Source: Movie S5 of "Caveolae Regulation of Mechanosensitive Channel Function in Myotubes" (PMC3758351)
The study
The authors grow myotubes from muscle cells isolated from C57-BL10 mice, perturb caveolae (cholesterol-rich membrane invaginations scaffolded by caveolin-3) by genetic or chemical means, and test the effects on mechanosensitive channels, membrane mechanics and calcium.

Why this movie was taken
It follows cultured myotubes exposed to 5 mM methyl-β-cyclodextrin (MβCD), which removes cholesterol, for comparison with a peptide that targets caveolin-3 interactions (filmed separately). The cells are loaded with Fluo4-AM, a calcium indicator that is brighter when calcium rises. Left panel: DIC; right panel: Fluo4 fluorescence of the same field (the panels are not labelled; this is judged from their appearance). MβCD is added to the bath at about frame 4. There are 40 frames over 156 min, so about 4 min apart. Other cells (fibroblasts, myocytes) can be present in these cultures. Temperature is not stated for this movie, and no scale is given.

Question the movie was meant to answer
Do calcium level and cell shape change in myotubes during MβCD treatment, and if so, when and in which cells?

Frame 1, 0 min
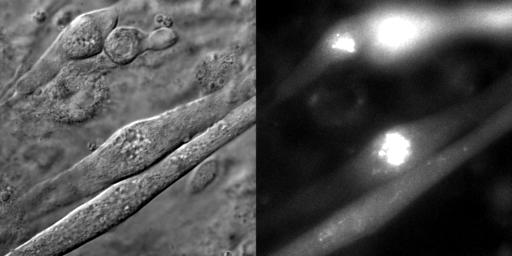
Myotubes keep resting cytosolic calcium very low by pumping it out across the plasma membrane and into the sarcoplasmic reticulum, so a modest leak through surface channels can matter. Caveolae, scaffolded by caveolin-3 and dependent on cholesterol, are thought to hold spare membrane and to buffer tension, which may also limit the opening of mechanosensitive channels. MβCD will pull cholesterol from the membrane, probably flattening caveolae but also disturbing other cholesterol-dependent domains and proteins, so any response will not be specific to caveolin-3.

Before MβCD, the two long, parallel cells in the middle of the field, probably myotubes, are extended and smooth-edged, with dim, even Fluo4 along their length, consistent with low resting calcium. The upper of the two swells around a granular region where Fluo4 saturates in clustered puncta. A spindle-shaped cell above has a similar cluster. These are probably vesicles or other organelles that trapped dye, rather than cytosolic calcium spikes. Rounded, bleb-like bodies lie beside that spindle cell, and an intense, out-of-focus glow nearby suggests a thicker, dye-rich or already calcium-loaded cell, so not every cell starts healthy. The flat, granular cell between, perhaps a fibroblast, is almost dark. Because dye loading differs, each cell is best compared with its own baseline.

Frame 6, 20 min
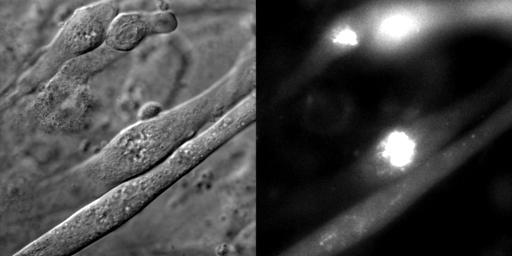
Neither myotube shows a calcium overload in the first few minutes of MβCD, which reached the bath only in the second half of this interval. Both stay elongated, and their diffuse Fluo4 signal holds level; the slight dimming at 20 min affects the whole field, so it does not report calcium removal. Pumps and stores are still coping with any new leak. That does not show that caveolae are intact: cholesterol loss may have begun without visible effect, and a brief transient could fall between frames. The upper myotube's saturated cluster looks somewhat broader, more likely from dye trapping or focus than from a cytosolic rise.

The clearest local change is a rounded body beside the upper myotube, first visible around 12 min and distinct by 16 min. It is only faintly fluorescent, so it may be a bleb or a neighbouring cell rounding up; its attachment to the myotube is unclear. Its appearance near the time of addition does not establish that MβCD caused it, particularly since a large, pale, out-of-focus oval body had already appeared alongside by 4 min, before MβCD. It may be a detached membrane sphere or a lifting cell. The small oval cell below the myotubes fades between 8 and 12 min, but a faint elongated trace stays in its place, so it has more likely thinned or left focus than been washed away.

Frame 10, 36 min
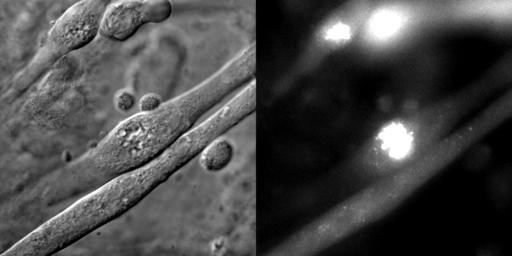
The small flat cells are giving way before the myotubes. Beneath the lower myotube, where the small oval cell had faded, a thin granular patch gathers into a spindle by 24 min and a smooth ball by 28 min, so this is probably the same cell pulling itself together. A second small round body condenses beside the earlier one by 24 min. This suggests the earlier body was a neighbouring cell or cell fragment rounding up, rather than a bleb of the myotube. The granular flat cell also pulls in its arm beside the spindle cell. Cholesterol loss probably weakens adhesions and the membrane's link to cortical actin, letting contractile tension pull thin cells into balls. Handling or ageing of the culture could do the same.

The rounded bodies stay only faintly fluorescent, so their rounding shows no obvious calcium overload, though they may hold little dye. Both myotubes remain elongated with no sustained rise in diffuse Fluo4. The upper one's outline tightens somewhat and its vesicles look coarser, perhaps early retraction. The spindle cell brightens at 24 min, with its tapering end well above both neighbouring frames, and returns by 28 min. The myotubes do not brighten with it, so this was probably a brief calcium transient in that cell.

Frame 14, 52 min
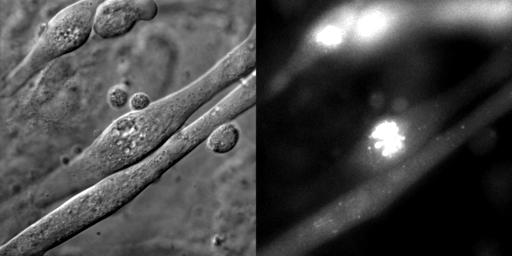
The spindle cell shows the clearest sustained rise in diffuse Fluo4 so far. The signal steps up from 40 min and is still raised at 52 min. It roughly doubles in a rounded swelling at the tip of the tapering end but gains only about a fifth nearer the body. Cytosolic calcium is probably climbing slowly as entry or store leak outpaces removal, though the uneven gain means that thickening of the retracting tip, dye escaping the bright organelles, or glow from its out-of-focus neighbour could contribute. The brightening at 24 min lasted one frame; this one has not subsided so far.

The small round cell beneath the lower myotube also brightens a little, by about a fifth over this interval, without shrinking. It is still dim, but the trend fits a slow calcium gain.

The two myotubes still hold calcium low, with diffuse signal level or slightly dimmer. The upper one is changing shape first: its arm narrows beside the bulge and a gap opens between it and its partner, suggesting slow retraction as adhesion weakens. Its vesicles look coarser and more separate, perhaps swelling. Shape is therefore shifting without a matching calcium rise there. The other rounded bodies stay intact and faint, and the granular flat cell loses texture, from further retraction or focus.

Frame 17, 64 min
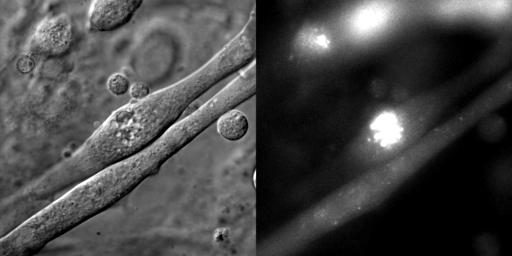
The spindle cell fails abruptly between 56 and 60 min, about 20 min after its diffuse Fluo4 began its sustained rise. Its tapering end disappears and its body collapses into a coarse, granular lump with a bleb-like sphere alongside. The saturated cluster then shrinks further by 64 min, but the lump keeps a moderate, grainy Fluo4 signal, so this is not a complete loss of dye. The trapping organelles are probably emptying into the collapsed cytoplasm, and the membrane may have ruptured, leaving dye bound in the condensed remnant. Detachment and a shift in focus could contribute. The order fits calcium overload preceding death, but one cell cannot show that calcium caused it, or that MβCD did.

The small round cell beneath the lower myotube becomes a smooth sphere and keeps brightening, to roughly twice its signal at 28 min. It does not shrink, lies over a dark background and has no saturated cluster, so a real rise in cytosolic calcium is likely here, slower than in the spindle cell and still without collapse.

Both myotubes stay elongated with low, nearly level diffuse Fluo4, so they still have intact membranes and working calcium removal. The upper one keeps its bulge and bright cluster.

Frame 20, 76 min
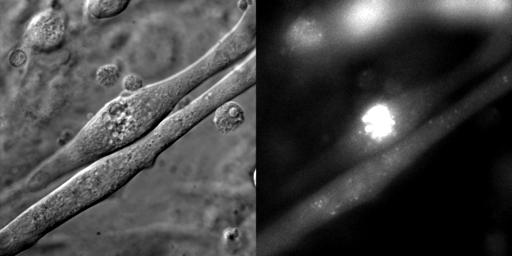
The small round cell beneath the lower myotube now dies after a calcium rise of its own. Its Fluo4 climbs fastest just before the end and peaks at 68 min, at about 2.7 times its 28-min level, while it is still smooth. By 72 min a round body, probably its nucleus, stands out and the signal has fallen by nearly half; by 76 min the cytoplasm is coarse and the signal is only about a third of its peak. Calcium entry probably outran removal until the membrane became permeable and let dye escape. A gradual rise followed by abrupt failure has now been seen in two cells, and this one is free of trapped-dye clusters and neighbouring glare.

One of the round bodies beside the upper myotube coarsens similarly, so rounding was a step toward death for at least one cell. The spindle cell's remnant also loses its last bright cluster between 68 and 72 min, as its organelles release dye or their contents drift out of focus, but its body still holds a moderate diffuse signal.

Both myotubes still retain dye and show no clear cytosolic calcium rise. The upper one keeps changing shape: its lower arm narrows beside the bulge and separates further from its partner, probably by slow retraction.

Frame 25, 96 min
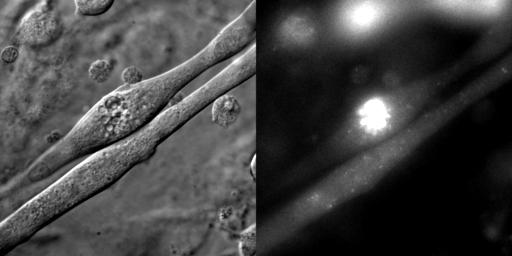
Both myotubes remain in a slow, compensated phase, about 80 min after MβCD was added. Their diffuse Fluo4 stays low and nearly level, and both retain dye and a continuous outline, so their membranes have not become grossly leaky and calcium removal still keeps pace. In isolated adult mouse muscle fibres, too, MβCD raised resting calcium only modestly and did not break the permeability barrier (PMC4392612). Resistance here may reflect greater volume, membrane reserve or pumping capacity than in the small cells, but one field cannot separate these.

The upper myotube's change is mostly internal: its granular region now shows distinct round vacuoles, the largest at its upper end, while the saturated Fluo4 cluster persists. This fits dye-trapping organelles that have swollen, perhaps because cholesterol loss disturbs endosomal traffic, although sharper focus may exaggerate it. Its retraction has largely paused.

Among the small cells, the second round body beside it turns coarser, and the dead cell near the lower myotube persists as a granular remnant. Farther below, near the field's edge, a compact granular body spreads into a looser vesicular clump between 80 and 88 min, probably a dying cell blebbing or breaking up. The out-of-focus bright cell becomes more compact and intense by 92 min, from rising calcium, rounding or refocusing.

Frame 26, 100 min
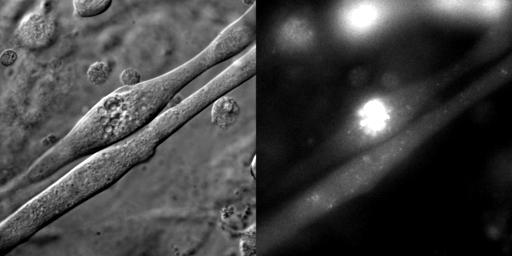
Neither myotube visibly departs from its compensated state in these four minutes, about 85 min into MβCD. Diffuse Fluo4 stays low and essentially level along both, their outlines remain continuous, and the gap between them does not widen, so calcium removal still matches any added leak and the membranes still hold dye. The upper myotube's vacuoles and saturated cluster keep nearly the same size and arrangement, which argues against rapid ongoing swelling or release of the trapped dye. Its lower nucleus-like oval looks less distinct, probably because of a slight focus change.

The dead cell beside the lower myotube and the two coarse round bodies persist as faint remnants. The vesicular clump farther below, near a cell at the field's edge, also keeps nearly the same form and holds little Fluo4. Its break-up is slow, as expected of a cell that is already dead or dying.

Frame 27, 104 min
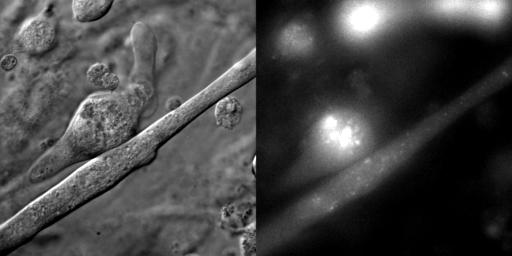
The upper myotube's slow retraction becomes an abrupt collapse between frames, about 90 min into MβCD. Its upper arm loses its distant anchorage and the lower end pulls in to a blunt tip, leaving a faint trail, while the middle thickens into a granular mass. Weakened adhesions probably gave way under tension, letting the cell recoil, though active contraction could also have driven it. A finger-like process now projects from its upper end, perhaps the recoiled arm or a large bleb, and it shows almost no Fluo4, suggesting dye loss there.

Diffuse Fluo4 rises around the cluster, which breaks into separate clumps as the vacuoles lose their arrangement. Calcium may be entering, but thickening and dye released from organelles would also brighten this region. With no clear rise at 100 min, the order of calcium entry and recoil is unresolved.

The two coarse round bodies are drawn together, probably dragged by the recoil. The lower myotube stays extended with low, nearly level Fluo4, so failure is cell by cell.

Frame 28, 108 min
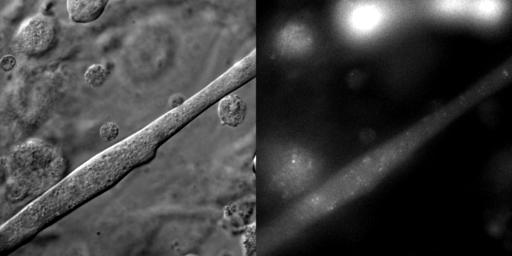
The upper myotube has now failed, within about four minutes of its recoil. Its body has balled up into a coarse, blurred mass beside the lower myotube, near where its lower tip had been, and the saturated Fluo4 cluster has given way to a faint haze with one small bright spot. Calcium recovery would not empty the organelles and destroy the cell's shape together, so the plasma membrane has probably ruptured and the vacuoles have released their dye. Lifting out of focus would also dim it. The diffuse brightening at 104 min was therefore brief, unlike the long rises in the spindle cell and the small round cell, and again its order relative to rupture is unresolved.

The finger-like process is gone, withdrawn into the mass or torn away. The large, pale, out-of-focus sphere nearby is not its product: it stood there well before the recoil. No new large membrane sphere is seen leaving the myotube. The two round bodies have come apart, or one was uncovered as the myotube moved away.

The lower myotube stays extended and retains dye. Its diffuse Fluo4 is level or marginally brighter, too little to call a calcium rise.

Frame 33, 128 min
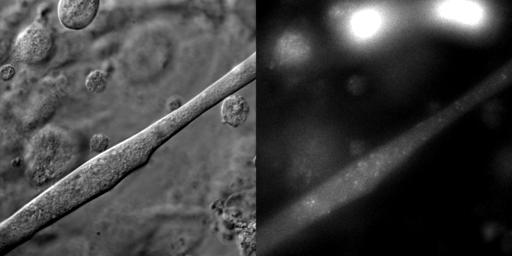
The remaining myotube still holds calcium low about 115 min into MβCD, nearly 25 min after its neighbour recoiled. It stays stretched between its anchorages with a continuous outline. Its diffuse Fluo4 is level or very slightly brighter, and small puncta persist, so its membrane keeps dye in and calcium removal keeps pace. The texture coarsens a little, perhaps from early vesicle swelling or focus.

The failed myotube's remnant confirms its death: its last bright spot fades by 116 min and only blurred haze is left, while its mass rounds up, as expected if the remaining dye escapes through a ruptured membrane. Partial lift out of focus adds to the blur.

Not every failed cell empties. The granular lump left by the spindle cell still holds moderate Fluo4, nearly level since about 80 min. Either its membrane has resealed or never fully opened, or dye is bound in the condensed remnant and reports bath calcium. The dead small cell beside the lower myotube also regains a little signal, which favours residual dye. An intensely bright, out-of-focus cell contracts from a two-lobed shape into one compact body, but saturation hides any calcium change. The vesicular clump below continues to break up with little dye.

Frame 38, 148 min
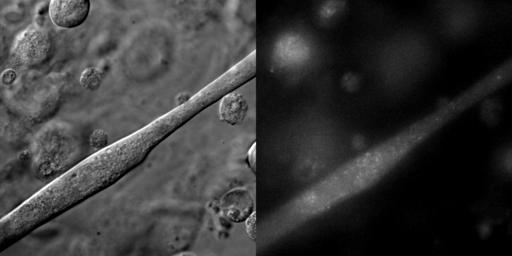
The two intensely bright, out-of-focus cells lose their Fluo4 abruptly and separately, one between 128 and 132 min and the other between 140 and 144 min, with only a faint trace left by 148 min. Membrane rupture with dye escape is the likely cause, since calcium recovery would rarely take a saturated cell to near background in four minutes. Being out of focus, either could instead have floated away, and saturation hides any preceding calcium rise. With the first glow gone, the smooth round cell near it shows its own weak, punctate Fluo4, so it was not the source and shows no overload.

The spindle cell's granular remnant keeps its moderate Fluo4 almost unchanged as its neighbours' glow disappears, so that signal is its own. A steady signal in a cell that has already collapsed more likely reflects trapped dye than a live calcium response.

The remaining myotube stays extended and intact about 135 min into MβCD. Its wide middle is slightly brighter and more finely vesicular, perhaps a small calcium rise or swelling of dye-trapping organelles, but nothing like overload. Below it, the vesicular clump inflates into a clear, dye-poor bleb, as expected of a dead cell's loosened membrane.

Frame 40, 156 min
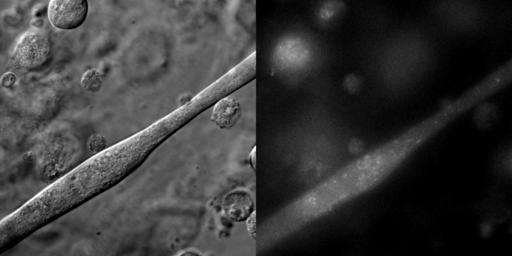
The surviving myotube ends the recording still compensated, about 140 min into MβCD. It stays stretched and continuous, its diffuse Fluo4 is level or only marginally brighter, and its puncta persist, so its membrane holds dye and calcium removal still copes. A few vesicles beneath its upper edge look larger, perhaps from slow organelle swelling, and the step in its lower edge smooths slightly, hinting at a small change in tension or volume. Neither is a clear start of failure.

The spindle cell's remnant stays moderately bright without a clear further rise or dye loss, and the dead small round cell beside the lower myotube brightens slightly. Residual dye in dead cells can therefore still change its signal, which need not report living calcium control. Below the myotube, the dead cell's clear bleb becomes smaller and more granular, probably deflating, though focus could contribute.

Across the movie, shape loss and death came cell by cell. A sustained Fluo4 rise preceded failure in two small cells: the spindle cell, and more cleanly the round cell beneath the lower myotube. One myotube failed without a long rise and one survived, so these frames show no uniform calcium response, and without an untreated control they cannot assign the deaths to MβCD.

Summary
Myotubes keep cytosolic calcium low by pumping it out and into stores, and hold their stretched shape through adhesion, the cortex and membrane reserve. Cholesterol removal by MβCD (added at about 12–16 min) could strain all of these. Small flat cells responded first, rounding by 16–28 min while faint in Fluo4. Two small cells then showed a sustained Fluo4 rise before failing. The spindle cell rose from 40 min and collapsed at 56–60 min into a granular lump that kept moderate dye to the end. The small round cell beneath the lower myotube brightened about 2.7-fold from 28 to 68 min, then lost about two thirds of that signal by 76 min. The upper myotube narrowed, and its granular region became visibly vacuolated by 96 min with no clear cytosolic rise. It recoiled abruptly between 100 and 104 min, brightened around its cluster, and lost most of its dye by 108 min, probably through membrane rupture. Two bright, out-of-focus cells lost their signal at 128–132 and 140–144 min. The lower myotube stayed extended and dye-retaining to 156 min, its wide middle brightening by about a fifth after 108 min.

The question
The movie answers this partly. Shape clearly changes in one of two myotubes: slow narrowing from about 40–52 min, recoil at 104 min and a balled remnant at 108 min. Its only clear diffuse Fluo4 increase comes at 104 min, together with recoil, so whether calcium or mechanical failure came first is unresolved. The other myotube keeps its shape and near-baseline signal through 156 min. The best case of a rise before failure is the small round cell (28–68 min), which sits on a dark background and does not shrink; the spindle cell (40–56 min) is less clean because of retraction and glare. Neither is an identified myotube. In the companion peptide movie, Fluo4 in a long myotube jumps to saturation between consecutive frames soon after the peptide is added; nothing like that happens in these two myotubes before failure. Adult mouse fibres in MβCD likewise showed only a modest resting rise (PMC4392612). Four-minute sampling, saturation, dye loss, focus and the absence of an untreated control prevent firm conclusions about calcium transients or MβCD as cause.

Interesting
1. Adjacent myotubes had opposite fates. The one that failed carried a large dye-trapping cluster from the start, which became vacuolated; the survivor had only small puncta. Pre-existing organelle stress might mark vulnerability. Low confidence, with one cell each. Test: lysosome markers, cholesterol staining and survival tracking across many myotubes, with and without MβCD.

2. The upper myotube recoiled within four minutes after a long, slow retraction, suggesting that adhesions failed under tension. Moderate confidence in abrupt detachment, low in its trigger. Test: second-scale imaging with adhesion and ratiometric calcium reporters, plus myosin inhibition or calcium-free medium.

3. Dead cells kept or regained Fluo4. The spindle cell's remnant held moderate signal for over 90 min after collapse, and the small round cell's remnant brightened again late. Residual dye exposed to bath calcium probably explains this, though membrane resealing in the spindle cell is possible. Moderate confidence. Test: a membrane-impermeant DNA dye during the same recording, and calcium chelation in the bath after collapse.

